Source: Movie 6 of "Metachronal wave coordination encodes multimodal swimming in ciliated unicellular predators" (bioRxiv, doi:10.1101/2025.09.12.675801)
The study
The authors film freely swimming cells of the predatory ciliate Didinium nasutum at high speed, measure how the beating of its cilia is coordinated, and use a hydrodynamic model to ask how coordination relates to swimming. The cell has two dense bands of cilia around its circumference, one anterior and one medial. In a metachronal wave, neighbouring cilia beat with a phase difference.

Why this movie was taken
It belongs to the analysis of coordination around the whole circumference in cells spinning in place against the coverslip, seen end-on. The text indicates that this analysis uses the medial band. DIC microscopy, 20x objective, single panel, no fluorescent marker; no treatment is stated. The video was registered to cancel the cell's spin, so the cell body is held still while the background and frame edges may turn. The printed clock runs from 0 to 289.338 ms. The caption says 1000 fps, but the frame count and clock suggest finer sampling, so the exact rate is unsure. Scale bar 20 µm.

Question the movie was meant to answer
How is ciliary beating organised in space and time around the cell's circumference?

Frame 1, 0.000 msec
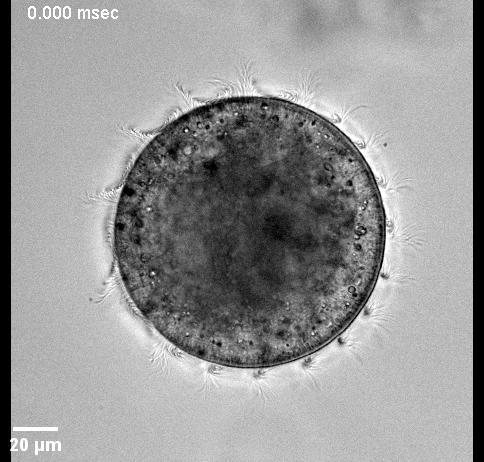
This is a single *Didinium nasutum* cell seen end-on, so its ciliary girdle, probably the medial band, rings the cell as a closed loop. Each cilium grows from a basal body anchored in the cortex. From work on cilia generally, axonemal dyneins bend it through a power stroke that pushes water and a recovery stroke that returns it closer to the surface. Neighbours beating slightly out of phase form a metachronal wave, and coupling through the water and the cortex may both help set that phase lag. Didinium uses these bands to swim and spin while hunting. Here the cell spins in place, and registration cancels that spin so ciliary motion can be followed against a still body.

The band already looks phase-ordered: cilia fan outward in roughly 16 to 18 tufts around a cell about 120 µm across, with lower or less visible cilia between them. The tufts are probably groups at similar beat phase. They average about 22 µm apart, but gaps run from about 15 µm along one side of the cell to nearly 40 µm on the opposite side. Because the ring closes on itself, a continuous wave would need a whole number of cycles around it. One frame cannot exclude fixed clumps of cilia, nor give wave direction or beat frequency; if these are wave crests, they should travel along the cortex while individual cilia stay rooted.

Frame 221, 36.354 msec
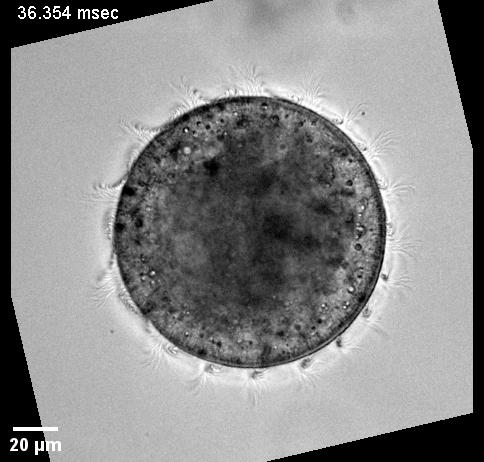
The cell drives metachronal waves around its girdle, with cilia passing the beat phase along the cortex. Successive tufts move the same way along both the tightly and widely spaced arcs, clockwise in this view, while the registered cortex holds still. This rules against fixed clumps. Each tuft reaches its neighbour's starting place by about 34 ms and is slightly past it at 36 ms, so the pattern repeats, giving a beat of about 29 per second if each passing crest is one stroke.

With similar periods all round, crests travel at roughly 0.5 µm/ms on the tight arc and 1.1 µm/ms on the widest, so the phase lag between neighbours probably varies around the girdle.

The background turns about 13–14° anticlockwise, so the cell itself spins clockwise, about one turn per second, in the wave's direction. If this band supplies the torque, its power strokes push water anticlockwise, and the wave probably runs against that stroke component.

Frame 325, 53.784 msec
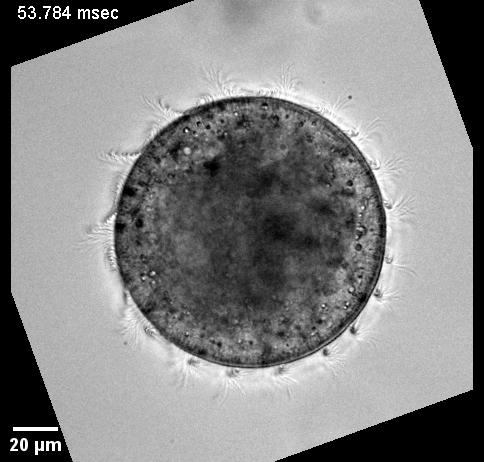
The girdle keeps driving its metachronal wave clockwise without a visible pause. Each tuft can be followed continuously, and most reach midway to the next tuft's earlier place after 17 ms. That is half a cycle, supporting the estimate of about 29 beats per second. Seventeen tufts remain, with no gain or loss of a crest, so the closed ring holds its whole number of waves.

Crests advance at about 0.5 µm/ms on the tightly spaced arc and about 1.1 µm/ms on the widest. Nearly shared timing with uneven phase lag explains this better than separate beat rates.

Along the tight arc, each crest has a dark knot 2–5 µm above the cortex with an outstretched fan standing almost directly over it. On the widest arc the order is spread out: a dark strip hugs the cortex ahead and the fan rises behind it. The knots are probably cilia crowded or bent along the viewing axis, perhaps in recovery, and the fans cilia extended for the power stroke; this view cannot confirm that. The cell meanwhile spins another 6–7° clockwise, still about one turn per second, consistent with steady torque.

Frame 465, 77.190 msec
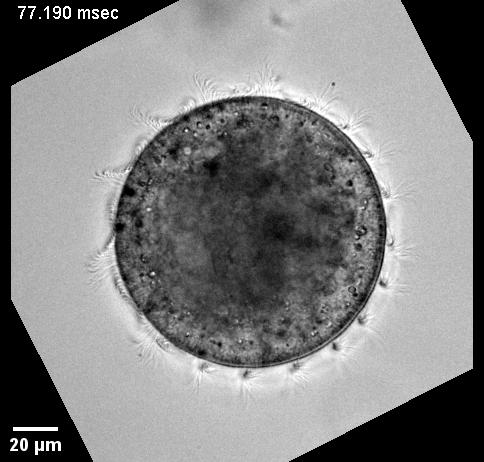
The girdle's cilia stay nearly frequency-locked around the ring while their phase gradient differs from place to place. Over these 23 ms nearly every tuft moves clockwise by about 0.7 of the distance to its neighbour, whether that gap is about 16 µm or over 35 µm. This gives a period near 34 ms, about 29 beats per second. With 17 crests retained, neighbouring cilia probably share one rhythm but have smaller phase lags on the long-wavelength arc. Crests there advance at about 1.1–1.3 µm/ms; the tight arc stays near 0.5.

Each dark knot glides smoothly along the cortex with its fan standing over it, as expected when rooted cilia enter the same beat stage in turn. One knot begins as a faint loop on a short stretch of the tight arc where crests are spaced a little wider, then darkens beyond it. Slight cell tilt or focus could explain this, so it need not mean a changed stroke.

The cell spins another 7° clockwise, about 0.8 turns per second, down from just over one. The beat rate does not fall with it, so net torque or drag has changed rather than rhythm.

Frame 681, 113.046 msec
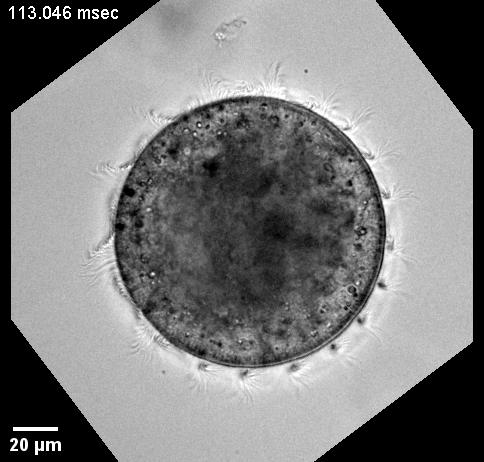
The girdle completes slightly more than one metachronal cycle in these 36 ms. Knots on the tight arc glide clockwise at about 0.5 µm/ms, and each ends just past its neighbour's former place. Crests on the long-wavelength arc overshoot by a similar fraction. The period therefore stays near 34 ms, about 29–30 beats per second, so shared frequency holds around the ring with 17 crests.

The successor crests inherit the spacing of the places they enter: gaps stay near 16–20 µm on most of the tight arc and reach nearly 40 µm opposite. The uneven phase lag thus belongs to regions of the cell, perhaps through local ciliary arrangement or coupling, although a tilt turning with the cell could contribute. A new knot also looks faint and looped on the same wider-spaced stretch within the tight arc, as its predecessor did, and darkens beyond it, suggesting a position effect.

The cell spins about 10°, or just under 0.8 turns per second, so its slower spin has persisted. With beat rate unchanged, stroke shape or drag near the coverslip may have altered; these frames cannot distinguish them.

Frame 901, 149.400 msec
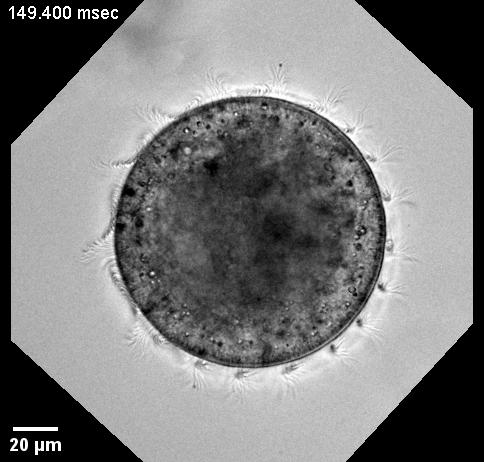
The girdle completes another metachronal cycle without visible change in rhythm or crest number. Over 36 ms every followed crest moves clockwise to its neighbour's former place and about 5–10% beyond, on tight and wide arcs alike, so the period stays near 34 ms (29–30 beats per second). One wide-arc crest covers almost 40 µm, about 1.1 µm/ms, without stalling.

On that arc, cilia ahead of each crest lie in a compressed strip against the cortex, while those at and behind it stand out and spread, tips pointing anticlockwise. On the tight arc, fine strands within each fan, probably single cilia or small bundles, sweep anticlockwise even as the crest moves clockwise, at roughly 0.6–0.9 µm/ms some 10–13 µm from the cortex. The extended cilia thus have a stroke component against the wave, in the direction that would spin the cell clockwise. Motion along the viewing axis is hidden, so the wave may still run mostly across the main power stroke rather than straight against it.

The cell has now turned nearly 50° in all, yet the tight arc and the place where faint knots darken stay on the same side of the body. This argues against a room-fixed optical effect; body tilt turning with the cell remains possible. Spin holds near 0.8 turns per second, so the earlier slowing has not continued.

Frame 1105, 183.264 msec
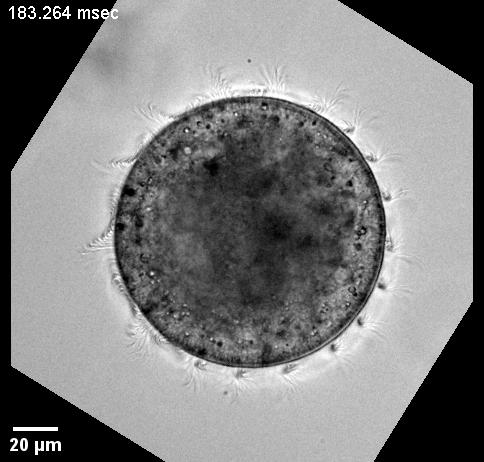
The girdle has run almost exactly one more metachronal cycle. After 33.9 ms each knot on the tight arc has glided clockwise, without stalling, into its neighbour's former place, to within about half a micrometre, so the beat period is close to 34 ms (29.5 per second). Crests on the wide arc match to within about 1 µm. The ring keeps about 17 crests, and cilia all around it return to nearly the same phase together.

Fan shapes recur less exactly than crest positions, so timing appears steadier than the outline of each stroke. Knots again form as faint loops and darken at the same place on the body, although the cell has now turned almost 60° in total. This strengthens the case for a phase pattern fixed to the cell, probably set by its cortex, though body-fixed tilt remains possible.

The cell spins nearly 11° in this one beat (about 0.9 turns per second), carrying its surface about 11 µm, not far short of a cilium's visible length. Spin is slightly faster than before at an unchanged beat rate.

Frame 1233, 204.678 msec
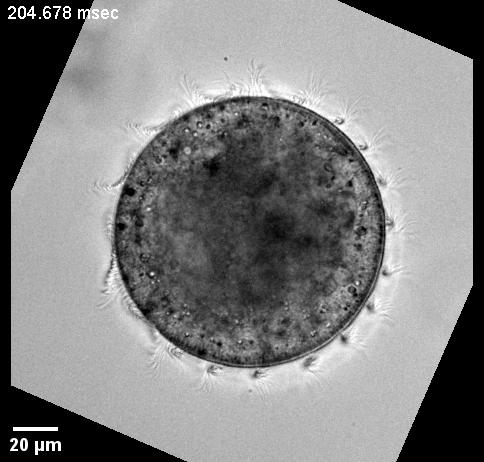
The girdle runs a little over 0.6 of another metachronal cycle. After 21.4 ms, knots on the tight arc have advanced about 10 µm (0.5 µm/ms), while wide-arc crests have moved about 24–26 µm (1.1–1.2 µm/ms). Both are roughly 0.6–0.7 of their local spacing, so the shared period near 34 ms, 17 crests and the uneven phase gradient all persist.

On the wider-spaced stretch within the tight arc, the next knot again appears as a pale loop under a spread fan, then darkens as it travels on. Cilia there may bunch less tightly because their phase lag is smaller, though body tilt could still alter how that looks.

The cell turns about 8° clockwise, a rate near 1.1 turns per second, up from 0.8–0.9, and it turns evenly. Because cilia at every beat phase are present around the ring, their torques should sum smoothly despite each cilium's pulsed stroke. The slow change in spin at constant beat rate therefore more likely reflects stroke shape or drag near the coverslip than beat timing.

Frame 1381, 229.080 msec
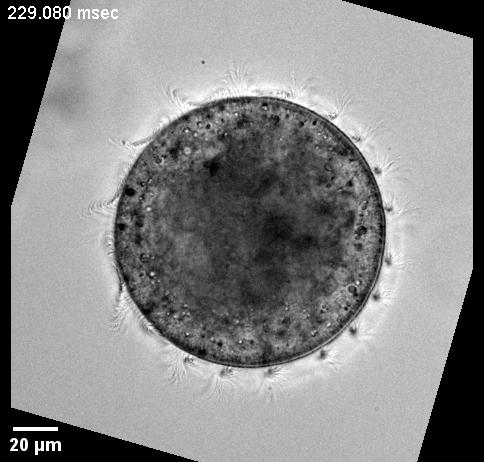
The girdle runs about 0.7 of another metachronal cycle in 24.4 ms, consistent with the shared 34 ms period. Wide-arc crests advance roughly 22–28 µm and most tight-arc knots about 12 µm, but knots crossing two stretches of the tight arc cover 17–18 µm. There, knot gaps widen from about 19 to 23–25 µm on entry and shrink again on exit. So the phase gradient varies on a fine scale too and stays tied to places on the body, probably reflecting local ciliary arrangement or coupling.

As a wide-arc crest passes, cilia form a dark bundle with tips pointing anticlockwise, then spread into a fan, then curl low. This is not a simple sideways sweep; since the band also drives forward swimming, much of the power stroke probably runs along the viewing axis, with the anticlockwise sweep as its smaller, spin-producing part.

The cell spins about 7.5°, or 0.85 turns per second, so the faster spin of the last interval was brief.

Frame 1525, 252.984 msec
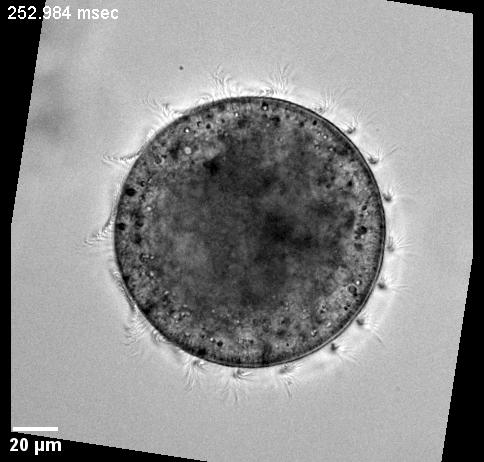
The girdle runs roughly 0.7 of another metachronal cycle in 23.9 ms, still at about 29 beats per second, and each crest changes speed according to which stretch of cortex it crosses. Most tight-arc knots glide clockwise 10–14 µm (about 0.5 µm/ms). The knots now crossing the two stretches noted last time instead cover 17–19 µm (0.7–0.8 µm/ms), without jumping. Different crests thus speed up at the same places on the body, as expected if beat frequency is shared but phase lag between neighbouring cilia is locally smaller. Simple body tilt should distort spacing smoothly around the ring, so it poorly explains two short stretches about 75° apart. Local basal-body spacing or coupling is likelier, though neither is visible.

Upstream of the first of these stretches, where tight-arc crests began the movie as loose pale loops, they have condensed into dark knots with about twice their early contrast. Their spacing has stayed near 16–18 µm, so crest appearance can change while phase lag does not.

On the wide arc, crests advance roughly 22–30 µm. Cilia lying low on the cortex lift into a bundle with tips trailing the wave, probably leaving recovery.

The cell spins about 7.5°, steady at 0.85–0.9 turns per second.

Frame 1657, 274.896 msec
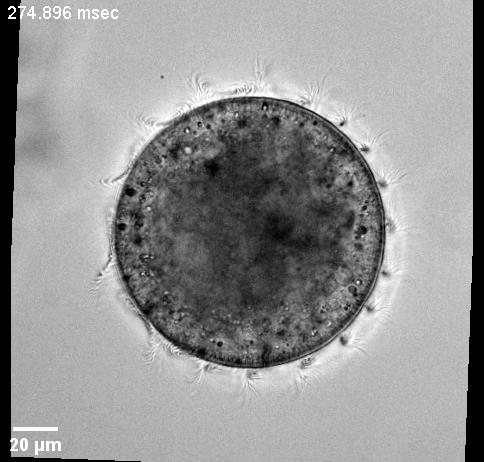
The girdle runs about 0.64 of another metachronal cycle in 21.9 ms, still near 29 beats per second. Most tight-arc knots glide clockwise 11–12 µm, while a wide-arc crest moves about 23 µm, again roughly two-thirds of its local spacing.

The clearest event is at the tight arc's exit. There a knot holds about 0.5 µm/ms while compact, then reaches roughly 0.8 µm/ms as it loosens into separately visible cilia above a spread fan. Phase lag and appearance change together at this border, so cilia on either side may differ in beat plane or posture as well as timing. Darkness alone is a weak guide, however: on the arc's upstream part, knots keep darkening, to over twice their early contrast, without a matching change in spacing. Tilt, focus or a gradually changing stroke could produce that.

The cell spins another 7° (about 0.86 turns per second), bringing the total near a quarter turn in eight beats. That the spacing pattern has stayed on the same side of the body throughout argues strongly against a room-fixed cause for it; knot darkness is less firmly fixed to the body.

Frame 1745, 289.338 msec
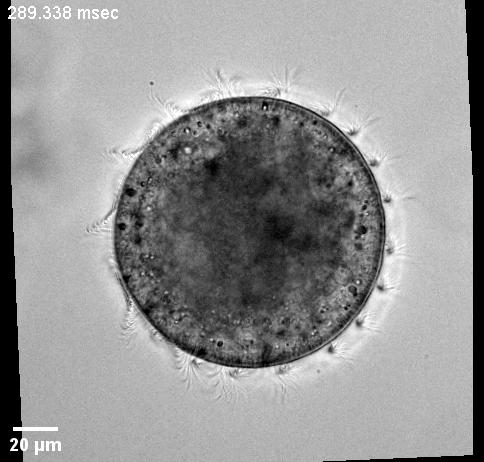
The girdle adds about 0.42 of a metachronal cycle in 14.4 ms, with 17 crests still running clockwise. Most tight-arc knots advance 6–8 µm (about 0.5 µm/ms). Those crossing the two fast stretches cover 10–11 µm, for the third interval running, so the local phase gradient is reproducible.

On the widest arc, a bundle first leans almost along the cortex, tips trailing the wave. As it advances about 20 µm (about 1.3 µm/ms), it stands up and opens into a loose fan. Behind it, the next group still lies low. Because cilia are rooted, this is successive neighbours reaching the same stage, probably lifting out of recovery.

The cell turns 4–5°, steady near 0.85 turns per second. Over roughly 8.5 beats, then, this ring shares a rhythm near 29 per second with unbroken waves, while phase lag varies by place on the body, probably set in the cortex. The locking is not perfectly rigid: by now the sector leading into the tight arc has crept ahead of the tight arc's middle by about a quarter cycle, without adding a crest.

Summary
The *Didinium* cell drives a dense ring of cilia, probably its medial band, as one closed train of metachronal waves. Cilia stay rooted in the cortex while beat phase passes from neighbour to neighbour, clockwise in this view. By 36 ms each crest had gone slightly past its neighbour's former place, and from 149 to 183 ms the pattern advanced almost exactly one cycle. The beat period is therefore about 34 ms, or 29 per second if the printed clock is right. The caption's 1000 fps would halve that; another end-on cell from this study (Movie 7), stepped at 1 ms, beats near 32 per second, which favours the clock. Seventeen crests persisted for roughly 8.5 beats.

Crest spacing differs around the cell: near 15–20 µm along most of one half, about 25–35 µm over much of the other, and nearly 40 µm at its widest. Crests travel at about 0.5 µm/ms on the tight arc and 1.1–1.3 on the widest. The body turned clockwise by just over 90° by 289 ms, at 0.8–1.1 turns per second with no matching change in beat rate. Extended cilia in the tight-arc fans sweep anticlockwise, against the wave and in the direction that would drive this spin, though the movie does not show which band supplies the torque.

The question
Partly to clearly. In this cell, beating is organised as a continuous wave in one circumferential direction, with a nearly shared rhythm and an uneven phase gradient. The 149–183 ms pair best shows the shared period, because crests on tight and wide arcs reach their neighbours' places together. Frames at 0, 77, 183, 229 and 289 ms show unequal spacing staying on the same side of the body with a constant crest number. Locking is not rigid: the sector leading into the tight arc gained about a quarter cycle on the arc's middle over the movie.

The movie does not resolve complete single-cilium strokes, phase along the cell's long axis, coordination with the anterior band, or what couples the cilia. Unbroken waves are not general: in Movie 7 the wave fades or breaks in patches. It also cannot say whether free-swimming cells behave the same way.

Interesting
1. The long- and short-wavelength arcs stay with the body through a quarter turn. The cortex may set local phase lag, through ciliary density or coupling. I am confident of the pattern, moderately of this cause, since body-fixed tilt could contribute. Test: image several focal planes and many cells, then map basal bodies in the same cells.

2. Crests speed up in two short stretches of the tight arc, about 75° apart, where gaps reach 22–28 µm. Basal-body spacing or coupling may change there. Both stretches are present from the first beats to the last, so I am fairly sure of the effect, but its cause is a guess. Test: compare local phase maps with basal-body and cortical-fibre staining over longer recordings.

3. Compact dark knots loosen at the tight arc's exit and on one of the fast stretches, so beat plane or posture may change there. Yet knots on the arc's upstream part more than doubled in contrast during the movie while their spacing barely changed. My confidence in a true stroke difference is therefore low, because focus or tilt could mimic it. Test: track single cilia in three dimensions at high speed across these borders.

